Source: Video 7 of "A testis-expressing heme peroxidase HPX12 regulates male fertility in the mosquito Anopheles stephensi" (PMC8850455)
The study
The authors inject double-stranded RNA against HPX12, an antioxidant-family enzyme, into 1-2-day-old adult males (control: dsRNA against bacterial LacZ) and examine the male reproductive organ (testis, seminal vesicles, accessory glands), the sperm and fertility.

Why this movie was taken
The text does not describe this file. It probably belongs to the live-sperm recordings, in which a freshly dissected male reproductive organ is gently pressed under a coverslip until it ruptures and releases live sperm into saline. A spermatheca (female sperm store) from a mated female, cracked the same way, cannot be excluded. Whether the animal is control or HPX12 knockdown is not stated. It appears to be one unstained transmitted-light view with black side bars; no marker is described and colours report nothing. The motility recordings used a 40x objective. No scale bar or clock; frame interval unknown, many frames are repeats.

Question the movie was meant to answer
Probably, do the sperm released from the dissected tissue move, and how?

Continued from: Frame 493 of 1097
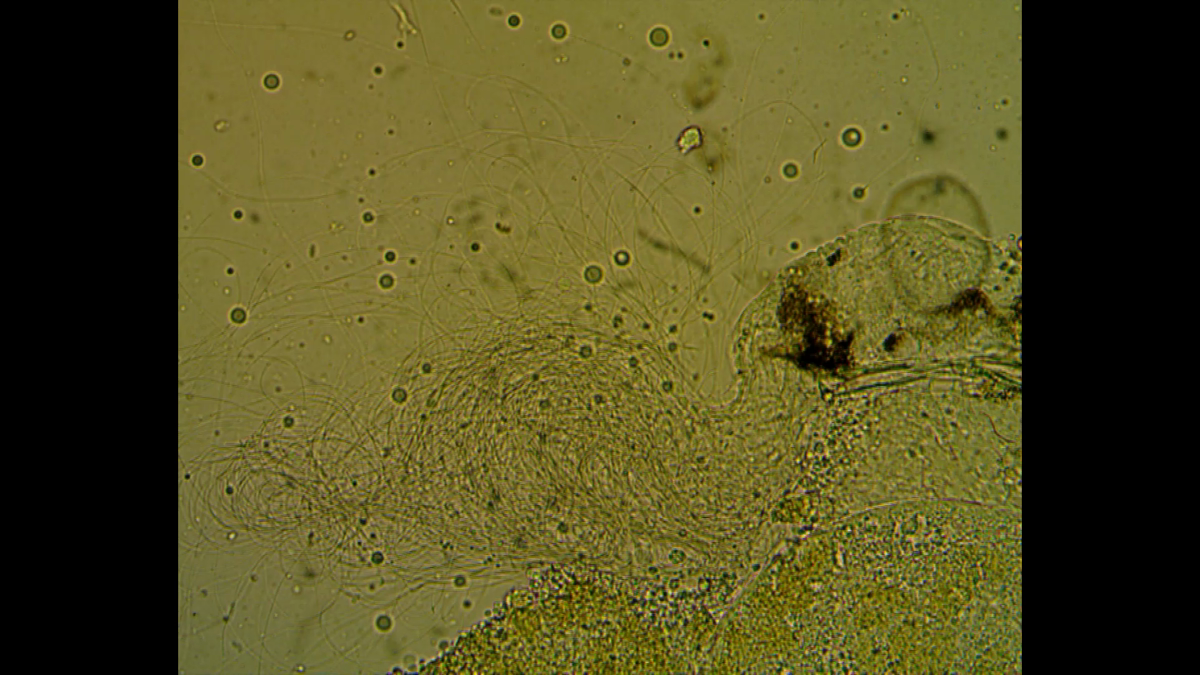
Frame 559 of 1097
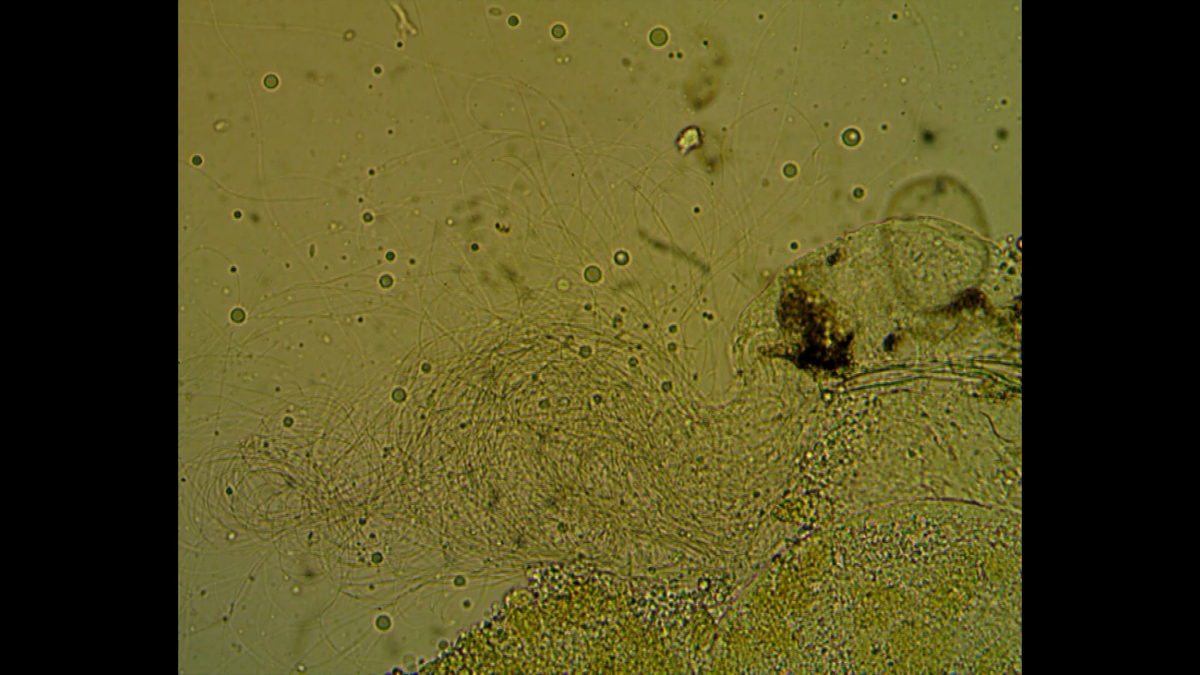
The sperm that left the mass has passed out of view, and its tail now lies across the fringe as a long, nearly straight line running from the crown of the swirl to the edge of the field. Closer to the mass, the tail that had been looped above the notch between coil and swirl comes undone: its loop narrows while the focus is still steady, then opens from one side until only a small hook is left at the end of the interval. A flagellum pulled lengthwise by its own beating would close and unwind a loop in this way; release of stored bending, once a snag gives, is the passive alternative.

Only late in the interval do sperm, droplet rims, the gland's wall and its grain change together, so the looser look of the swirl is another refocus rather than sperm dispersing. That refocus could hide part of the opening loop but does not explain its earlier narrowing. The thin loop beyond the pigmented lobe and other long arcs survive the change of plane, and the notch and granular strip stay in place, with no sign that more of the mass is being pushed out. Whether HPX12 was silenced in this animal cannot be read from any of this.

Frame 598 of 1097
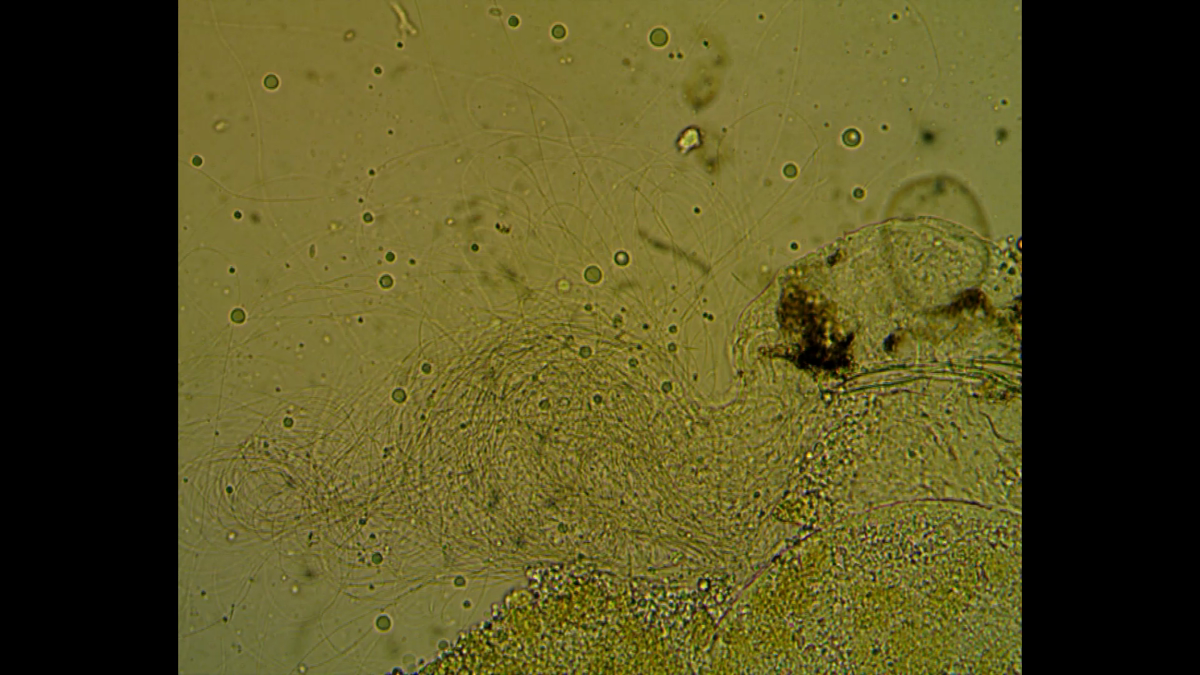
The sperm mass stays where it is, and the ruptured organ visibly releases no more of it. The granular strip, the notch and the strands beneath the pigmented lobe all hold their places, so whatever pressure drove the spill has probably largely dissipated. The last hook of the undone loop above the notch disappears early on, and the straight tail left by the sperm that swam out is faint but still in line, so that cell has not been drawn back.

Behind the strip, fine wavy texture and one curved, darker filament inside the tissue also stay still. These could be unreleased sperm or folds of the organ wall; the view cannot separate them. The swirl's nested arcs and some faint fringe tails look slightly different by the end, but the gland's wall also becomes sharper, so a small change of focal depth explains this better than bending flagella. In this blurred plane, small or fast beats would be missed.

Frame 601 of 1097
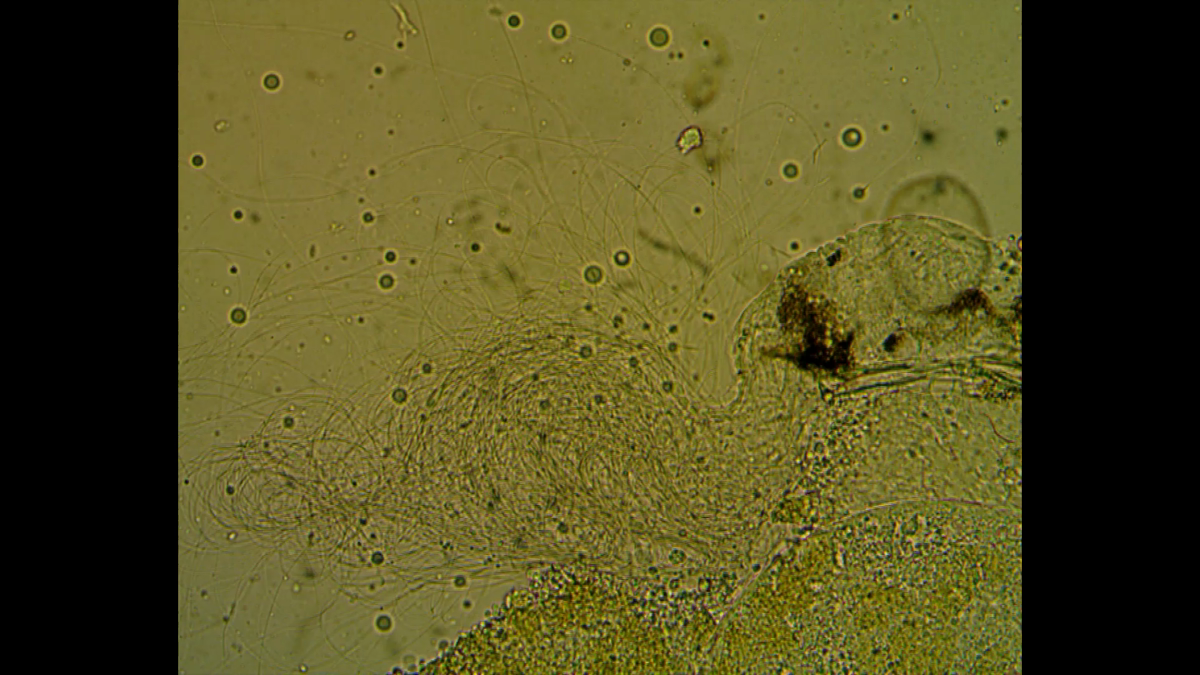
The sperm do not move over this brief interval; the focus returns to the layer seen before the blur. Tails, droplet rims, the gland's wall and its grain all change together in one step and then hold, while the large droplets, notch and granular strip keep their positions. The sharper nested arcs of the swirl, the clearer rings of the small coil and the extra tails fanning into the saline are therefore cells coming back into focus, not sperm that have just coiled or spread.

The returned plane tests the earlier changes. The tail that was looped above the notch does not reappear as a loop, so it really did come undone, and the straight tail running to the edge of the field is sharp again, marking where one sperm left.

Inside the tissue behind the strip, the fine wavy texture fades, so it lies mainly at another level. The curved filament there keeps its course but looks thinner and fainter, which favours a real thread or fold over a chance pattern; it could be an unreleased sperm, but that is a guess.

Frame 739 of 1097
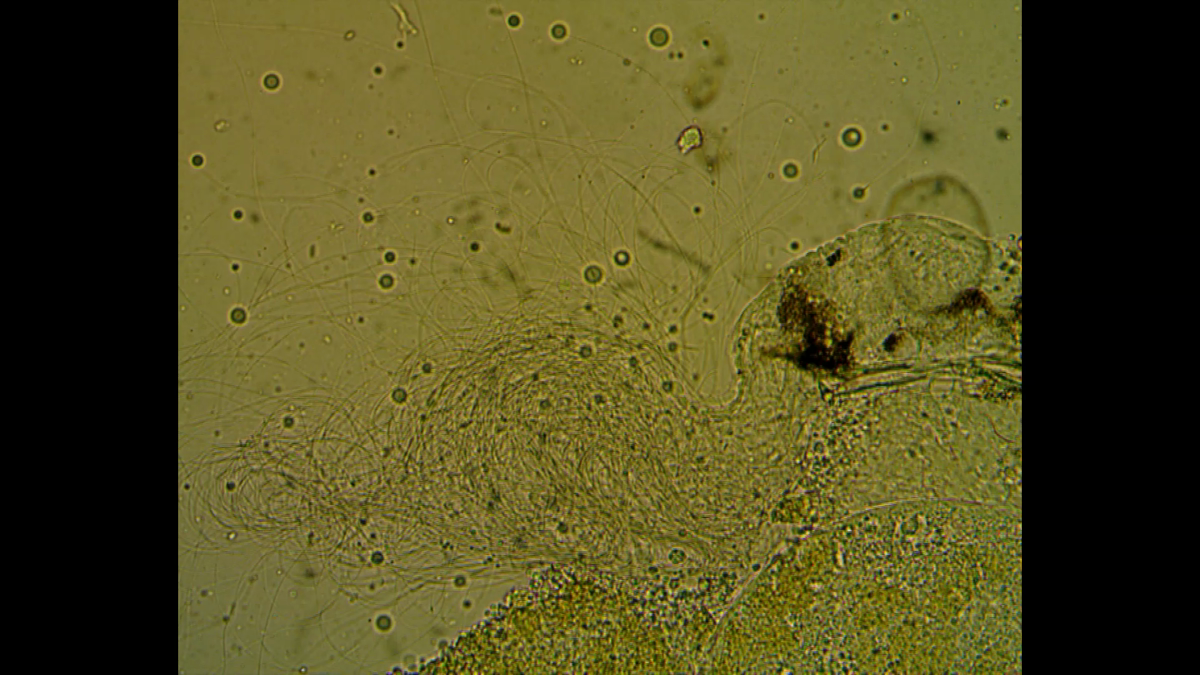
A second tail pushes out from the fringe while the mass as a whole stays put. Between the swirl and the fan of tails held at a large droplet, a new arc appears at about frame 640, widens outward over a few pictures, and comes to rest by about frame 670 with its far limb against a small droplet. The droplets around it stay in place and the focus is steady, so neither a current nor a new plane explains it. A sperm advancing along a curved path until it meets an obstacle would look like this; no head can be picked out, so a trapped tail buckling outward remains possible. Beside the pigmented lobe, another tail bows further and further out along the lobe's edge over the same period, as if fed from behind while its far end is held.

These are likely signs that some flagella still work, although no wave can be followed along them. The body of the broad swirl changes no more than the non-beating gland does, so nothing shows beating inside the dense mass. The straight tail crossing the fringe drifts slightly sideways but stays, and the notch and granular strip hold.

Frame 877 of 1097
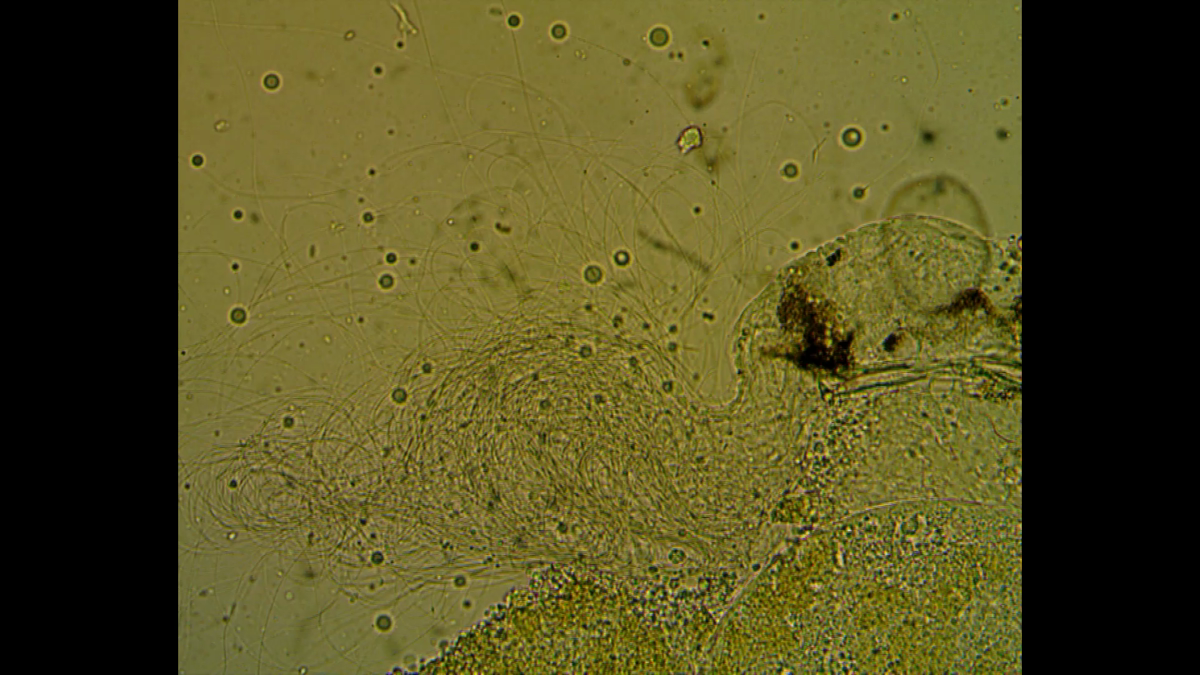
The sperm mass goes nowhere, and the dense swirl hardly changes: its pattern of strands persists almost as faithfully as that of the gland beside it. Movement is again confined to free tails and small particles. Several fringe filaments above the swirl sway sideways by about their own width, the straight tail reaching to the edge of the field shifts gently, and the new arc by the tail fan keeps its place with small sways, so whatever pushed it out has stopped or is blocked.

A droplet caught in the small coil also shifts a little toward the coil's centre, and one at the side of the tail fan creeps by a fraction of its width beside a larger droplet that does not move. Flexing or relaxing tails could nudge them, but so could Brownian motion.

No sperm is seen travelling in this interval. Without a bend seen moving along a flagellum, thermal sway and slow settling fit the fringe as well as weak axonemal beating. The notch and granular strip hold, with no renewed release.

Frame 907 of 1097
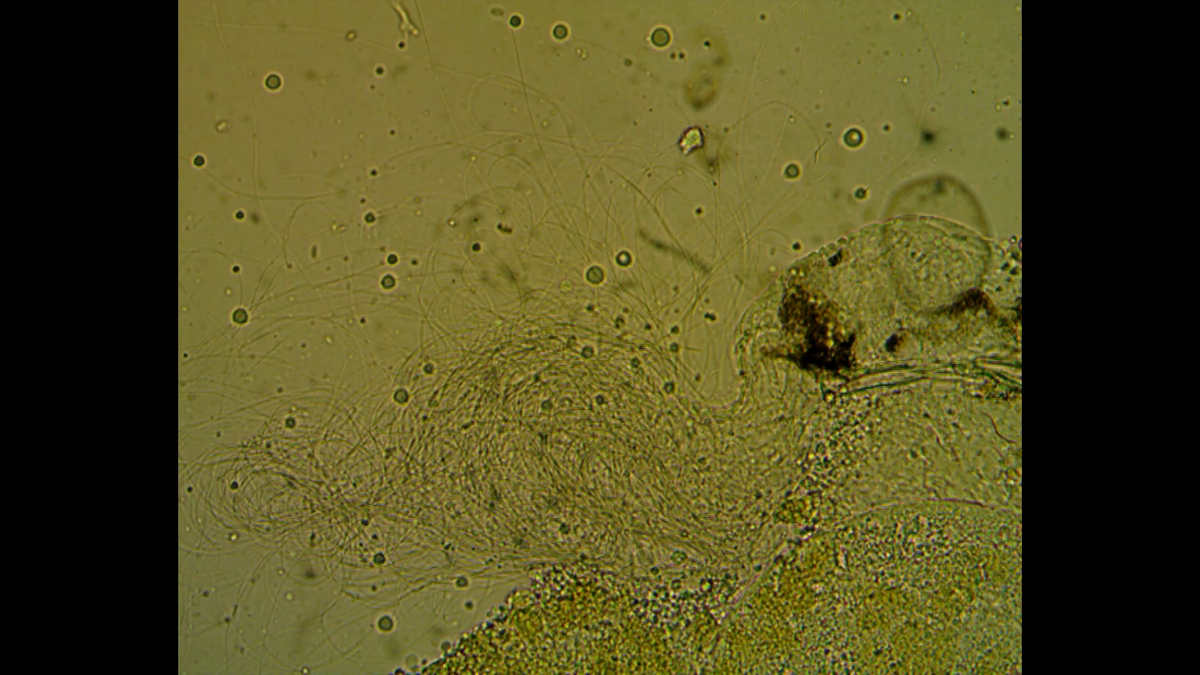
The spilled sperm make no net progress of their own; near the end of the interval the whole specimen begins to shift slightly, tissue, droplets and sperm together, as if the slide or coverslip were touched. The changes within the mass fit a small shift in focal depth better than beating flagella. The strands of the lower swirl become more diffuse, and over the same interval a droplet near the gland loses its dark rim, the gland's wall pales and the curved filament inside the tissue darkens. Parts that cannot beat therefore change along with the sperm.

The droplet in the small coil keeps its place relative to its neighbours. The long separate arcs, the fan of tails, the arc beside it and the straight tail crossing the fringe hold their courses. A couple of tiny particles newly visible in the open saline may have drifted or come into focus. The notch and granular strip stay fixed relative to the mass, with no further release.

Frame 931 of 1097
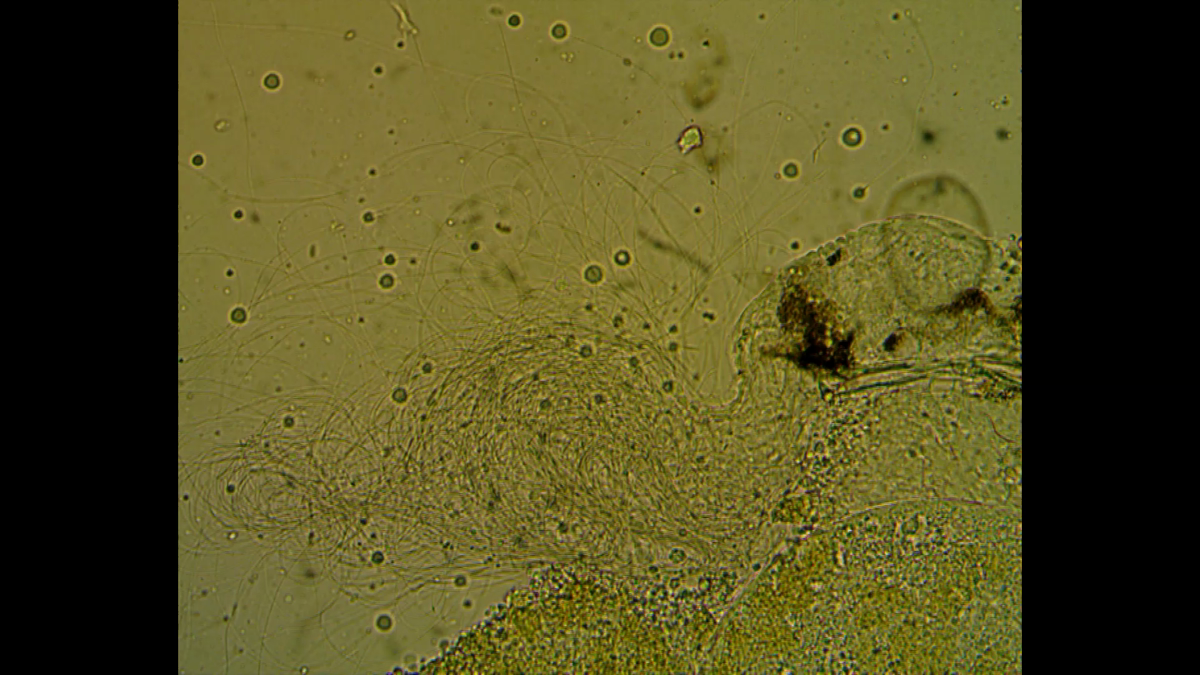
The spilled sperm make no net progress, but the saline around the small coil is probably stirred. The whole specimen shifts back slightly, and beyond that shared shift the droplet caught in the coil and a particle by the tail fan both move several times farther, in roughly the same direction; the large droplets move only with the tissue. A shared direction favours weak local flow, perhaps set up by the same disturbance of the slide, over independent Brownian motion, though two particles are few and another just beyond the coil hardly takes part.

In the broad swirl, the sperm's nested curves become a little clearer, and some straight tails in the open saline fade while a long arc above the far side of the lobe becomes easier to trace. Thin filaments could tilt or sway in such a flow, or simply meet the focal plane; no bend travels along any of them. The tail fan, notch, granular strip and curved filament inside the tissue hold, so there is no sign of swimming or further release in this interval.

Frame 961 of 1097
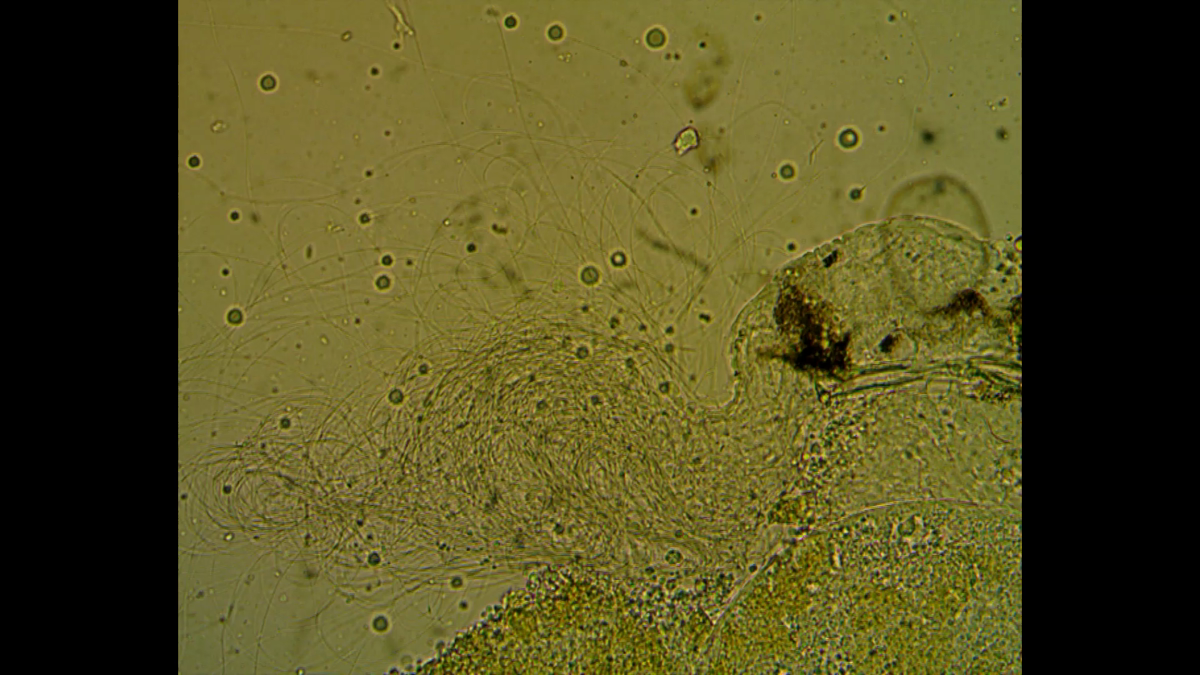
The sperm neither swim nor spread in this interval; the clearest movement belongs to the whole specimen. Late in the interval the tail mass, the droplets and the pigmented lobe shift together by a small, similar amount, more than in the preceding shifts, while the blurred specks, the short rod and the oval that are dirt in the optics stay put. The slide or the tissue under the coverslip has therefore probably moved a little. The droplet in the small coil keeps its place among its neighbours, so the weak flow I inferred there last time does not clearly continue.

Some tails in the open saline, including straight ones beyond the swirl, are easier to trace, the small coil's inner rings look clearer, and the long arc above the far side of the lobe fades. A slight depth change explains this mix better than flagella bending. The thin loop beyond the pigmented lobe moves with the specimen and keeps its shape, as a real but quiet or tethered cell would, and the notch and granular strip show no further release.

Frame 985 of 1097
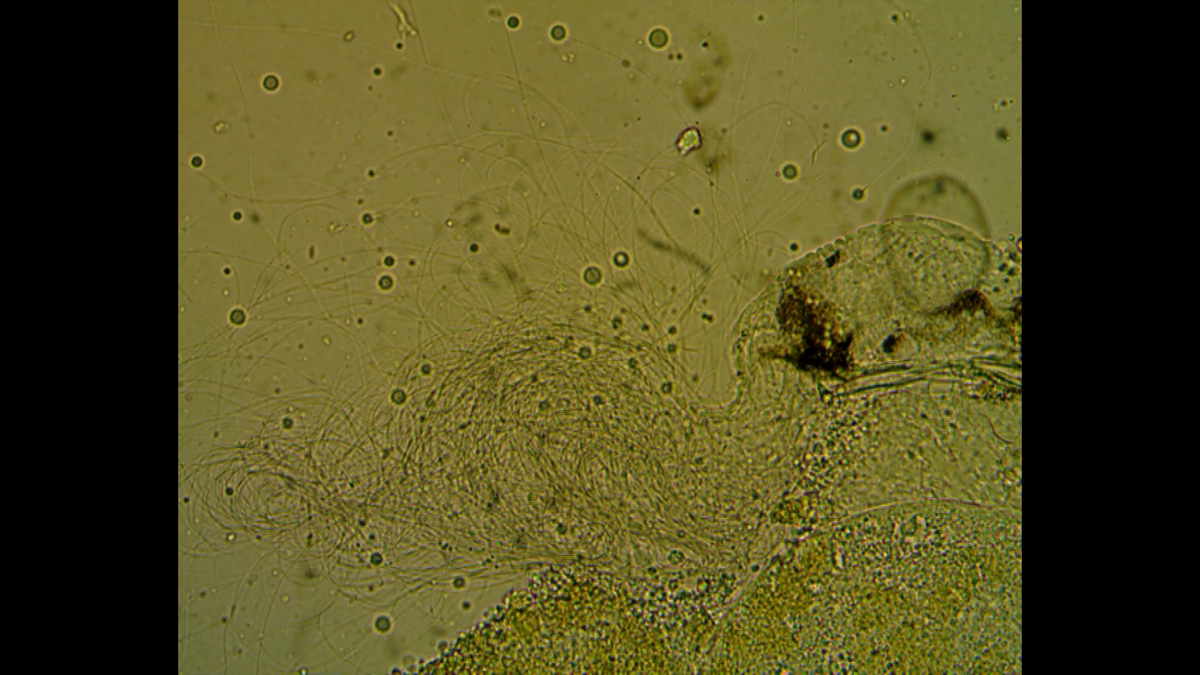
The spilled sperm neither swim nor spread in this interval, and the only clear displacement is again a drift of the whole specimen, this time largely back the way it came. The tail mass, its embedded droplets, the separate cells and the pigmented lobe shift together by a small, similar amount while the optical specks stay put. The droplet in the small coil keeps its place among its neighbours, so no local flow needs to be invoked there.

Strands in the lower swirl become darker and more continuous, and a long arc in the open saline beyond the lobe is easier to trace. A droplet also appears near the gland and the curved filament inside the tissue darkens, so a slight depth change is likelier than bending tails. That filament never changes its curve; if it is an unreleased sperm, which remains a guess, it is quieter than the free tails at the fringe. The thin loop beyond the pigmented lobe, the notch and the granular strip persist, with no further release.

